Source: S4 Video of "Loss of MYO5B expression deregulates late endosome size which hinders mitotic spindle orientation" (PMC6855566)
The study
The authors knock out MYO5B, which encodes the recycling endosome-associated motor myosin Vb, in human intestinal epithelial Caco2 cells with CRISPR-Cas9, and examine spindle orientation and cell division.

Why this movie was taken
It is the vacuole-containing example of a pair of knockout cells, one with and one without a large vacuole (over 1 µm across), filmed live to compare their spindles in the x-y plane. The label reads "MYO5B-/- vacuole(+)". Single panel, laser scanning confocal, 40x oil objective. β-tubulin-GFP (green) marks microtubules and the spindle; histone2B-mCherry (red, looking orange where it overlaps green) marks chromosomes. A white circle, when drawn, marks the vacuole, whose position was confirmed in bright field. Images were taken every 6 to 8 min; the printed clock runs from 0:00:00 to 4:30:00, read here as hours:minutes:seconds. Scale bar 2 µm.

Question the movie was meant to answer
In a knockout cell containing a vacuole, does the direction of the spindle axis change between the start and end of metaphase, and how does it lie relative to the vacuole?

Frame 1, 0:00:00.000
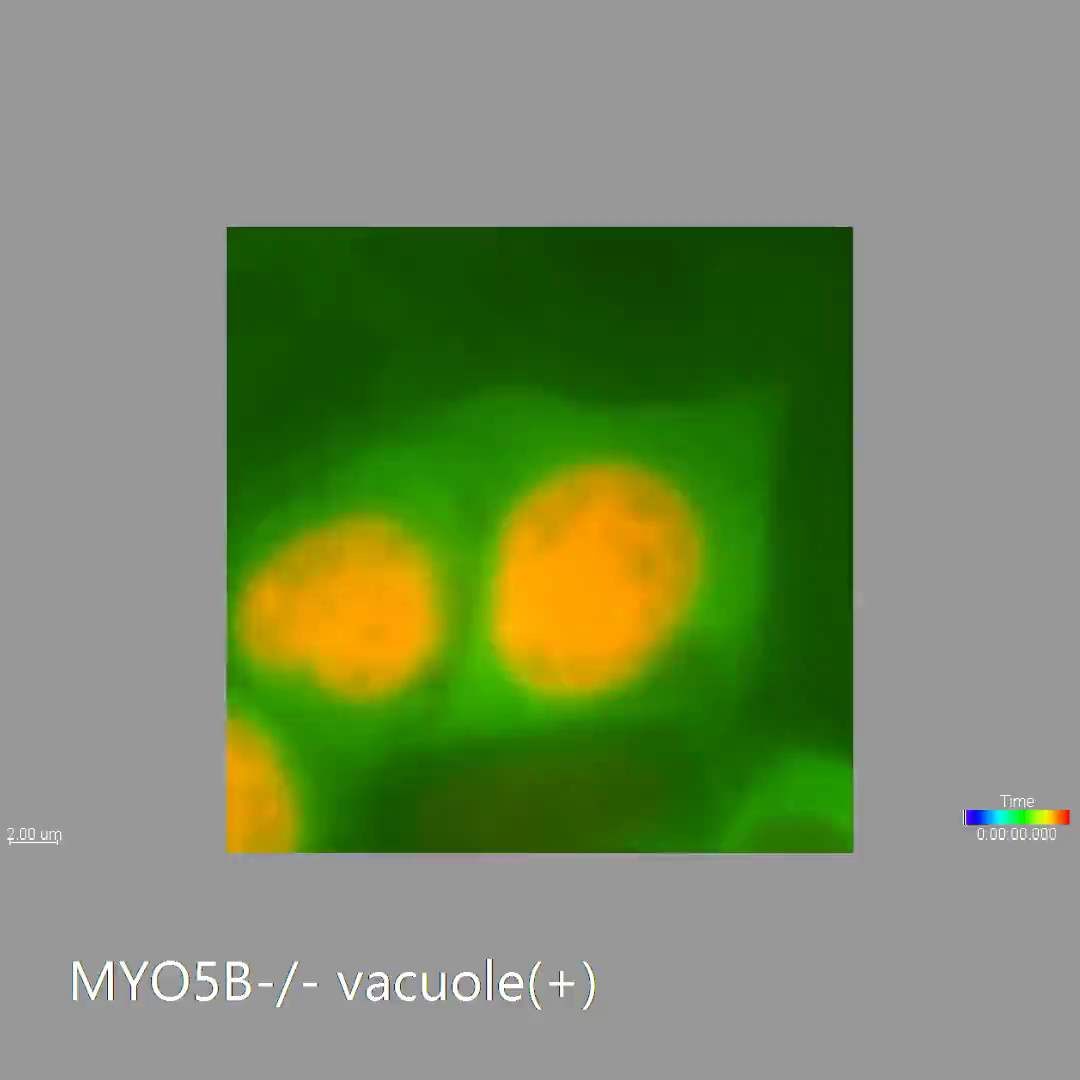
These Caco2 intestinal epithelial cells are still in interphase, before any spindle exists. In the two central neighbours, histone2B-labelled chromatin fills large, smooth-edged nuclei, with darker patches that are probably nucleoli. β-tubulin-GFP is spread through the cytoplasm, as expected of an interphase microtubule network and free tubulin unresolved here. Neither cell shows condensed chromosomes or paired bright poles, so which one will divide cannot yet be told.

In other epithelial cells, entry into mitosis turns this tubulin into a bipolar spindle that aligns the chromosomes at metaphase. Astral microtubules reach the cortex, where LGN–NuMA complexes hold dynein that pulls on them and turns the spindle to its axis. That axis sets where the daughters will lie, which helps keep an epithelium a single layer.

Myosin Vb normally works with Rab11 to move recycling endosomes along actin. Without it, apical membrane traffic fails, and these knockout cells can carry large vacuoles. A vacuole might obstruct the spindle, or disturb the astral contacts that steer it; alternatively, lost traffic itself could alter orientation. The test is whether the axis changes during metaphase, and how it lies relative to the vacuole. No vacuole is circled yet, and tubulin-poor areas alone cannot identify one.

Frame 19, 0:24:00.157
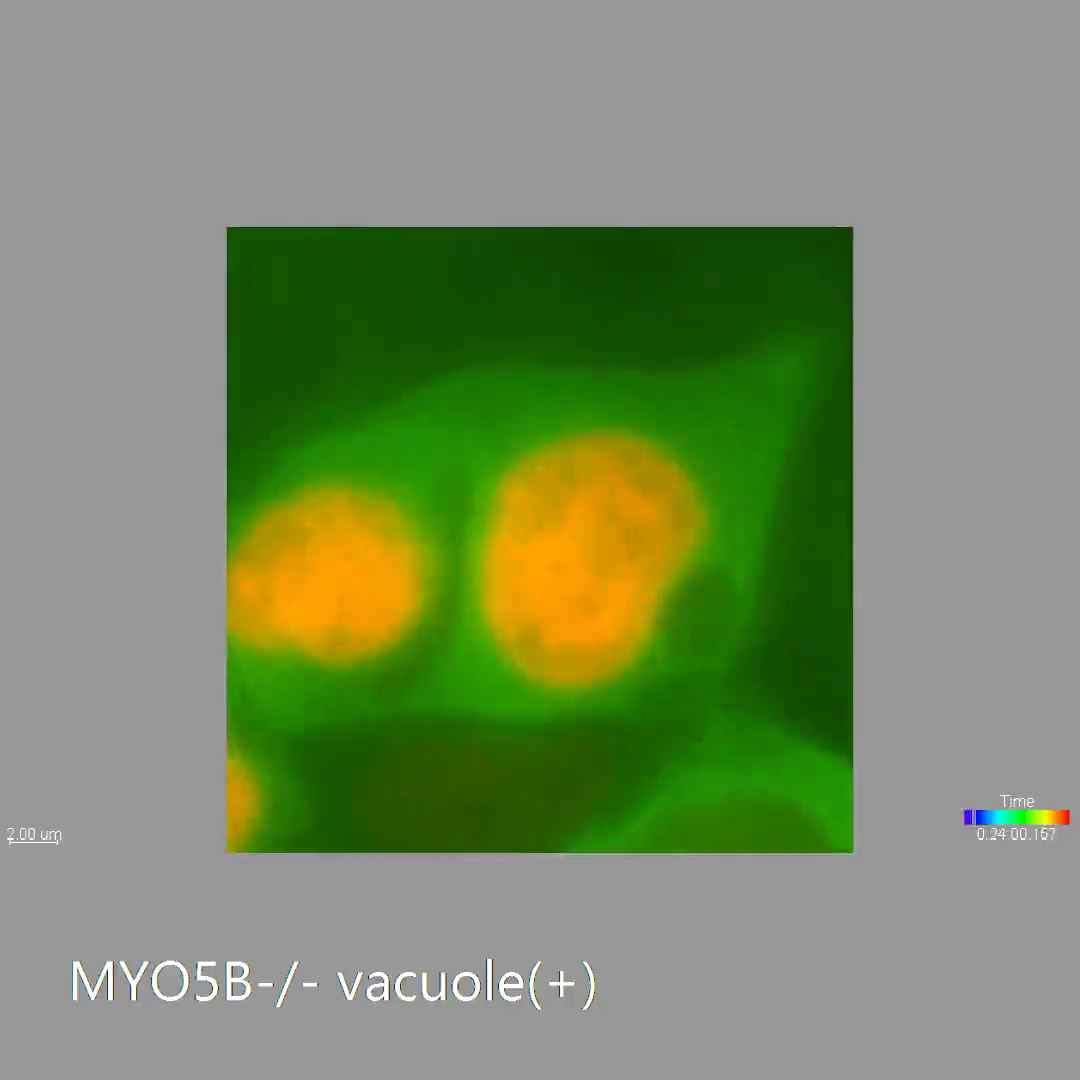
The larger central cell now appears to hold a rounded, fluid-filled compartment that presses into its nucleus. At 0:00:00 the nucleus was smoothly oval, with only a vague tubulin-poor area beside it. By about 12 minutes that side had become concave, and at 0:24:00 the dent remains, fitted around a round region about 3 µm across that lacks both tubulin and histone. Cytoplasmic tubulin separates this region from the cell edge, so it probably lies inside the cell and is a good candidate for the vacuole. Growth or movement of a vacuole against the nucleus would explain the dent, but a focus shift or nuclear reshaping could contribute, and no circle confirms it yet.

Both central cells remain in interphase, with decondensed chromatin and no spindle poles. If this is the vacuole, it already takes up space beside the nucleus, where it could later limit how a spindle fits or how its astral microtubules reach the cortex.

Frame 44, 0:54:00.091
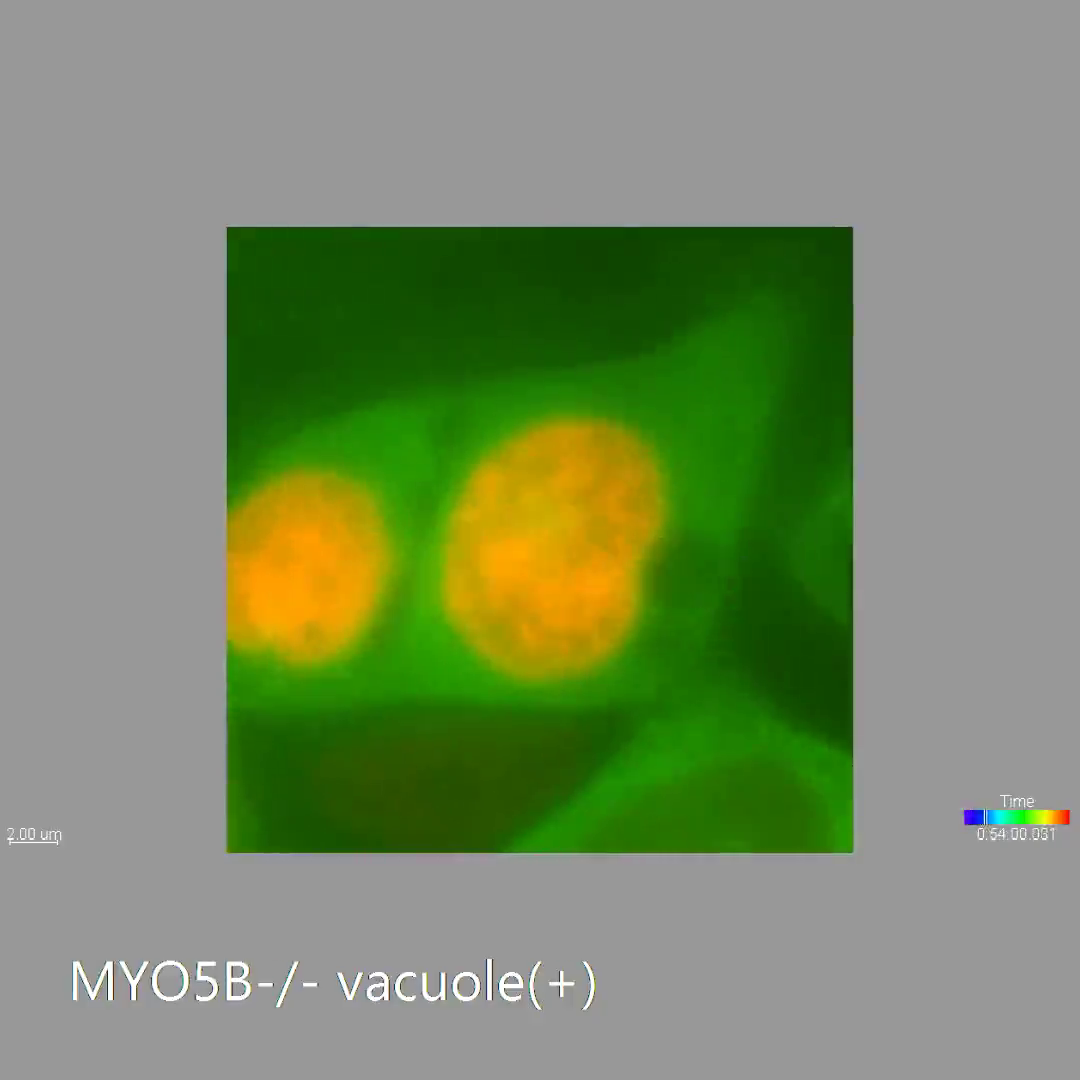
The vacuole is now confirmed: during this interval the authors' bright-field-checked circle marks a compartment about 3 µm across, against the dented side of the larger nucleus. This supports the earlier reading of that tubulin- and histone-poor region and makes a focus shift alone an unlikely explanation for it. The vacuole persists for the whole half hour, while the nucleus eases from a broad concavity to a rounder outline with a smaller notch at 0:54:00. Nucleus and vacuole are probably shifting against each other, though a slight change of focal plane could also alter the notch.

The cell has not entered mitosis. Its nucleus keeps a sharp edge that excludes most tubulin, and no paired poles have formed. Histone2B looks somewhat more mottled at 0:54:00, which might be the start of chromatin condensation, but the change is too slight to call prophase. The cells shift together across the field, so this movement gives no information about the future spindle axis.

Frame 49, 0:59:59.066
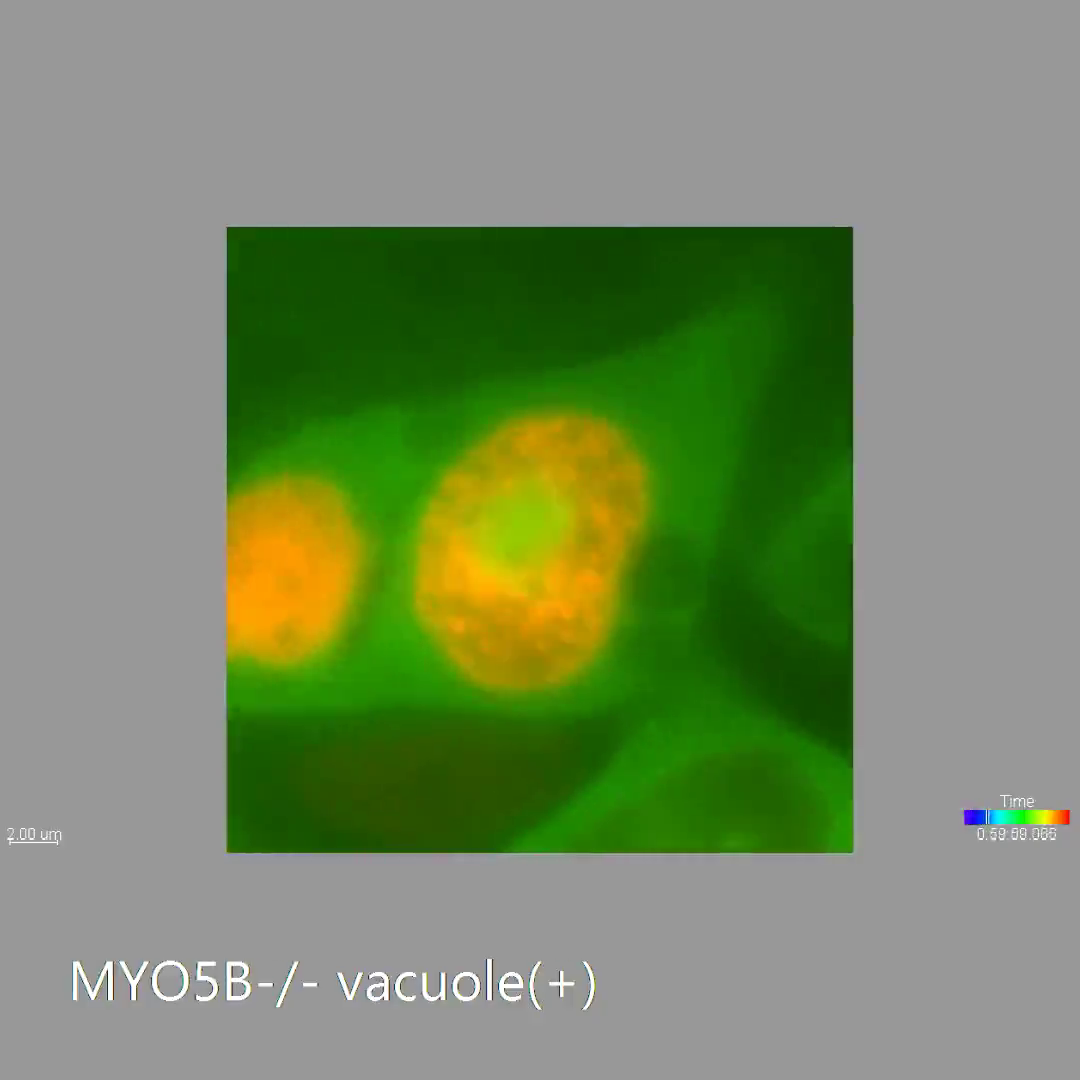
The vacuole-containing cell is now probably entering mitosis, in prophase. Within one 6-minute interval its histone2B signal changes from faintly mottled to coarsely granular, as expected when chromatin condenses, so the slight mottling at 0:54:00 was probably an early sign. The neighbour's chromatin stays smooth, which argues against a focus change common to both cells.

Tubulin has also gathered into a round focus about 3 µm wide over the nucleus, where histone signal is weak. This is probably an aster around maturing centrosomes, which in other cells recruit more γ-tubulin and nucleate more microtubules at this stage. It may lie above or below the nucleus, or in a dent of the envelope. Only one focus is resolved, so the centrosomes may be unseparated or stacked in depth, and no spindle axis can be read yet.

The nuclear edge remains sharp, so the envelope is probably still largely intact. The tubulin-poor vacuole region stays against the notched side, away from this focus.

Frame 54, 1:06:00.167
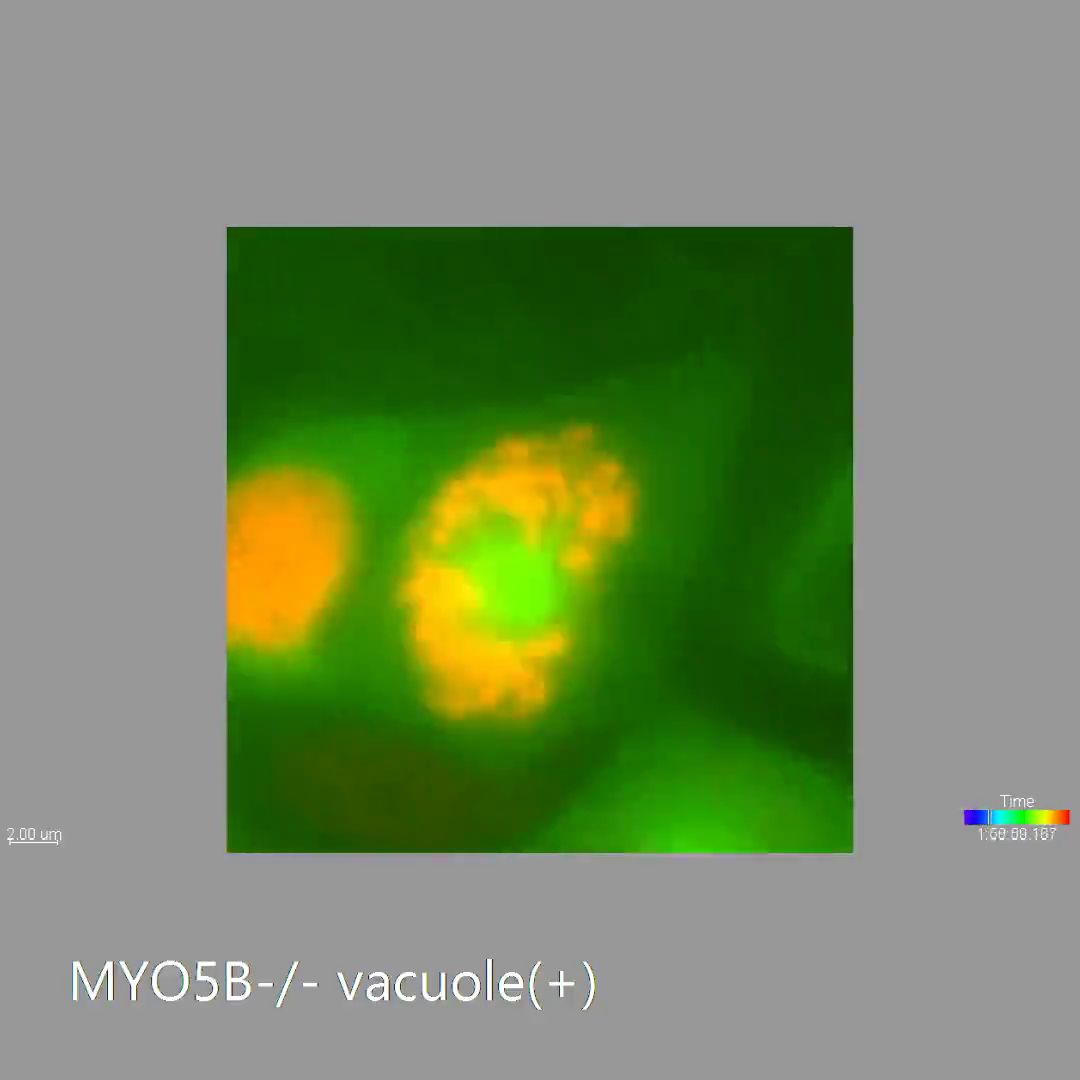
The vacuole-containing cell has probably broken down its nuclear envelope and entered prometaphase. Within six minutes its sharp nuclear edge gives way to a ragged C of condensed, lumpy chromosomes around a much brighter tubulin mass, still about 3 µm across. This strengthens the aster reading: microtubules now probably grow among the chromosomes and capture kinetochores. The mass has also moved to the middle of the chromosomes.

In other cells, early prometaphase chromosomes often form a ring around the young spindle. Here the poles may be stacked in depth or still close together, so the single mass gives no axis.

Cytoplasmic tubulin dims and the cell's pointed extension fades, fitting interphase microtubule disassembly and early rounding. A focus change probably contributes, because a non-dividing neighbour also blurs.

The gap in the C faces the side where the vacuole lay. The vacuole may have kept chromosomes out there, but it is not circled now, and chromosomes out of focus could leave the same gap.

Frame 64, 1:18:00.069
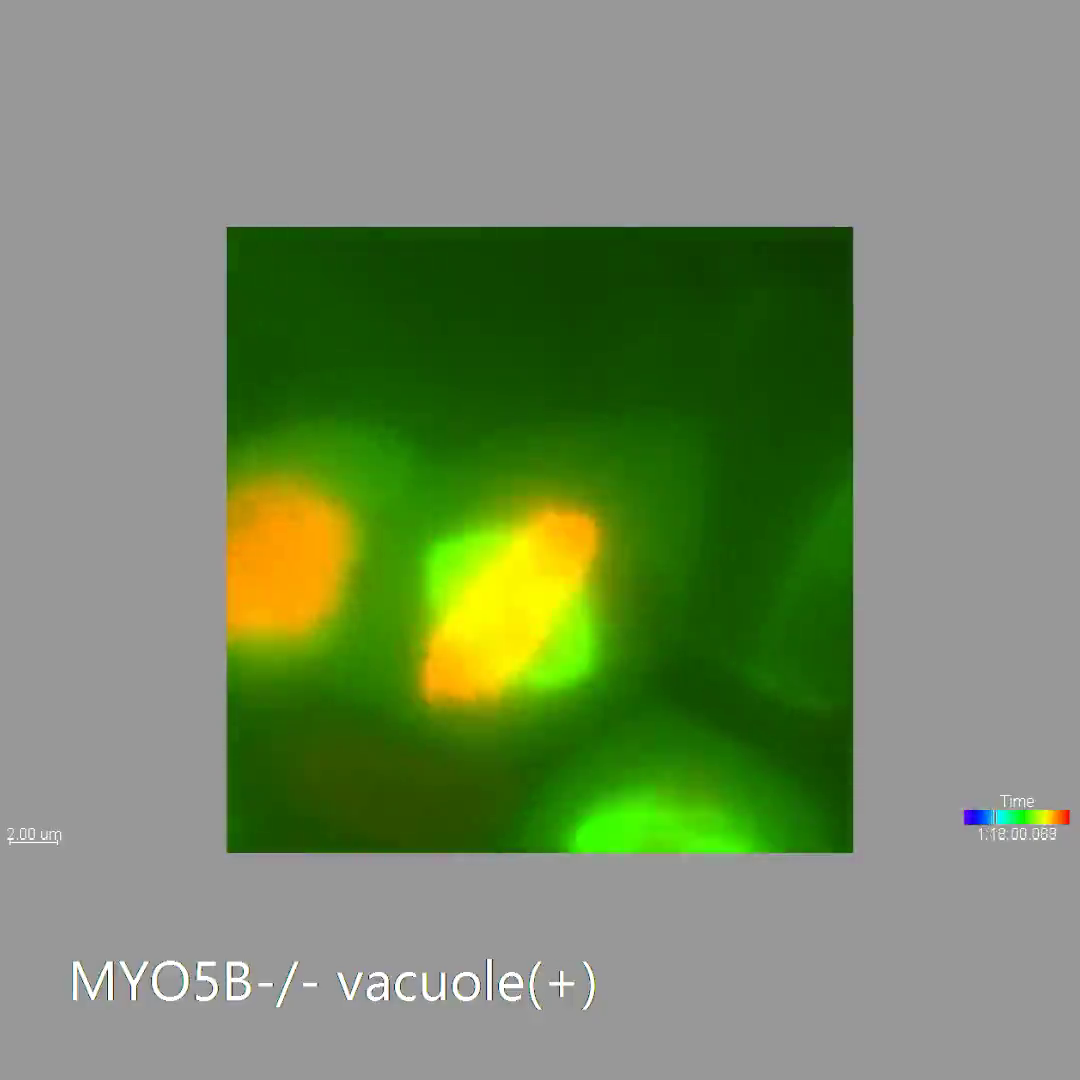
The vacuole-containing cell now has a bipolar spindle in the plane of the image, and its chromosomes have congressed. By about 1:12, the single tubulin mass has become two broad poles flanking a thick, ragged plate, with a chromosome bulge still off one side. By 1:18 the bulge is gone and the plate is narrower and straighter, fitting metaphase after late prometaphase. Kinetochore pulling and chromokinesin pushing probably balance the chromosomes midway between the poles. The poles were probably close together or stacked in depth at 1:06, then separated or swung into plane.

The starting axis can now be read across the plate. Between 1:12 and 1:18, plate and poles turn the same way by about 10–15°, suggesting slight early rotation; plate compaction or tilt could mimic this. The vacuole is neither circled nor resolved beside the bright spindle. The nearer pole points some 30–45° away from the vacuole's last seen side, so the spindle is not clearly aimed at it.

A lower neighbour rounds and gains a bright tubulin mass with only a faint histone2B patch beside it; it may also be dividing, but its stage is unclear.

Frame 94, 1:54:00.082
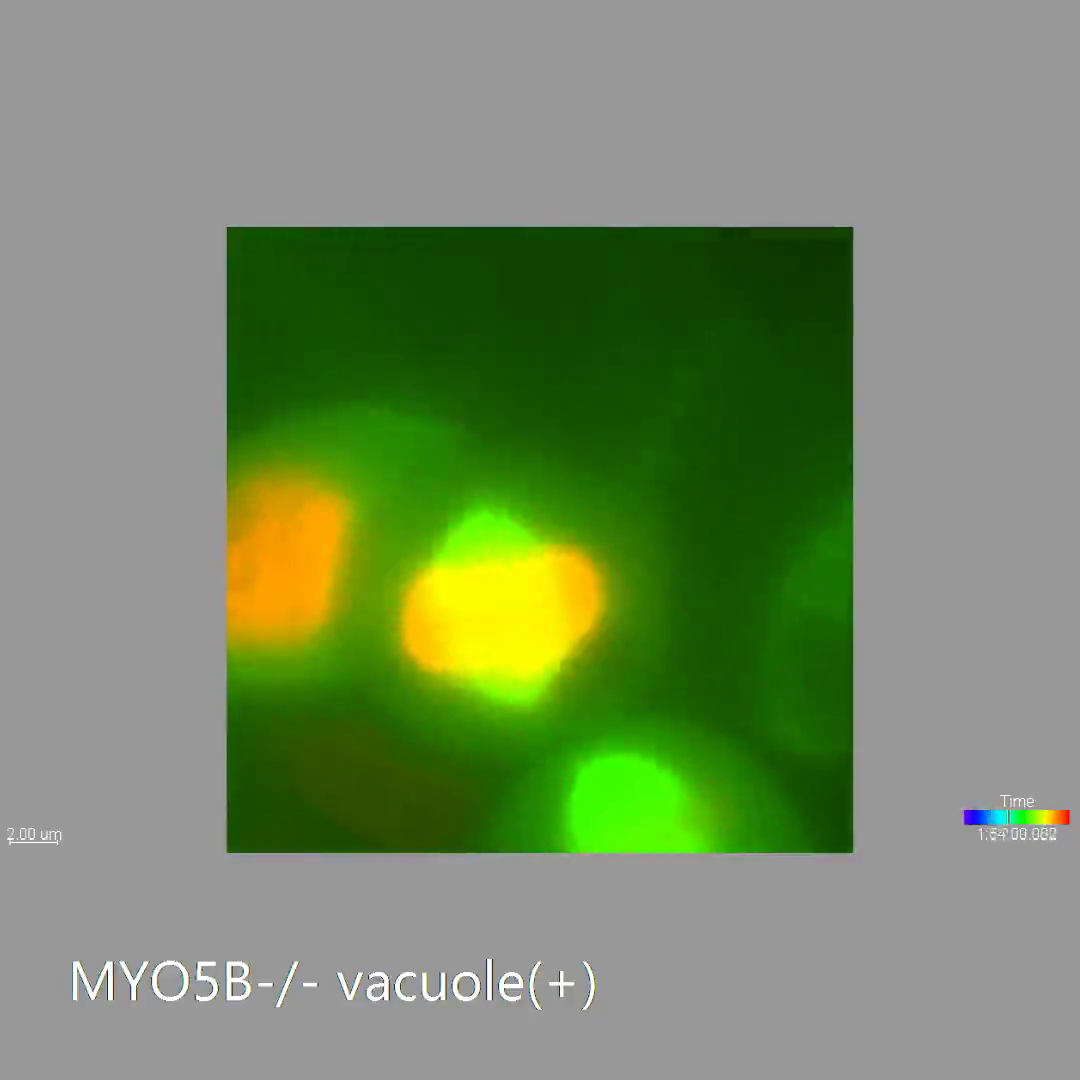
The spindle swings through a large angle during metaphase, first reversing the slight turn of 1:12–1:18. From 1:18 to about 1:36, plate and poles turn together by roughly 60°, about 3° per minute; they hold to about 1:42, then swing back by just over 20° by 1:54. Because both markers turn and neighbouring nuclei barely move, this is neither plate bending nor whole-field drift, though the whole rounded cell could be turning. The axis has therefore changed direction twice.

The poles also taper from blunt to pointed, as dynein and NuMA focusing would do, or as the spindle levels into the plane. Uneven dynein pull on astral microtubules probably drives the swing, and the reversals suggest that no cortical site holds the axis firmly. The main swing carries the nearer pole away from the side where the vacuole was last seen. Whether the vacuole causes this stays open, since it is neither circled nor resolved here and could have moved with the cell.

At 1:54 the plate is shorter and thicker, which could be tilt, loosening or the very start of anaphase; no gap between chromatids shows.

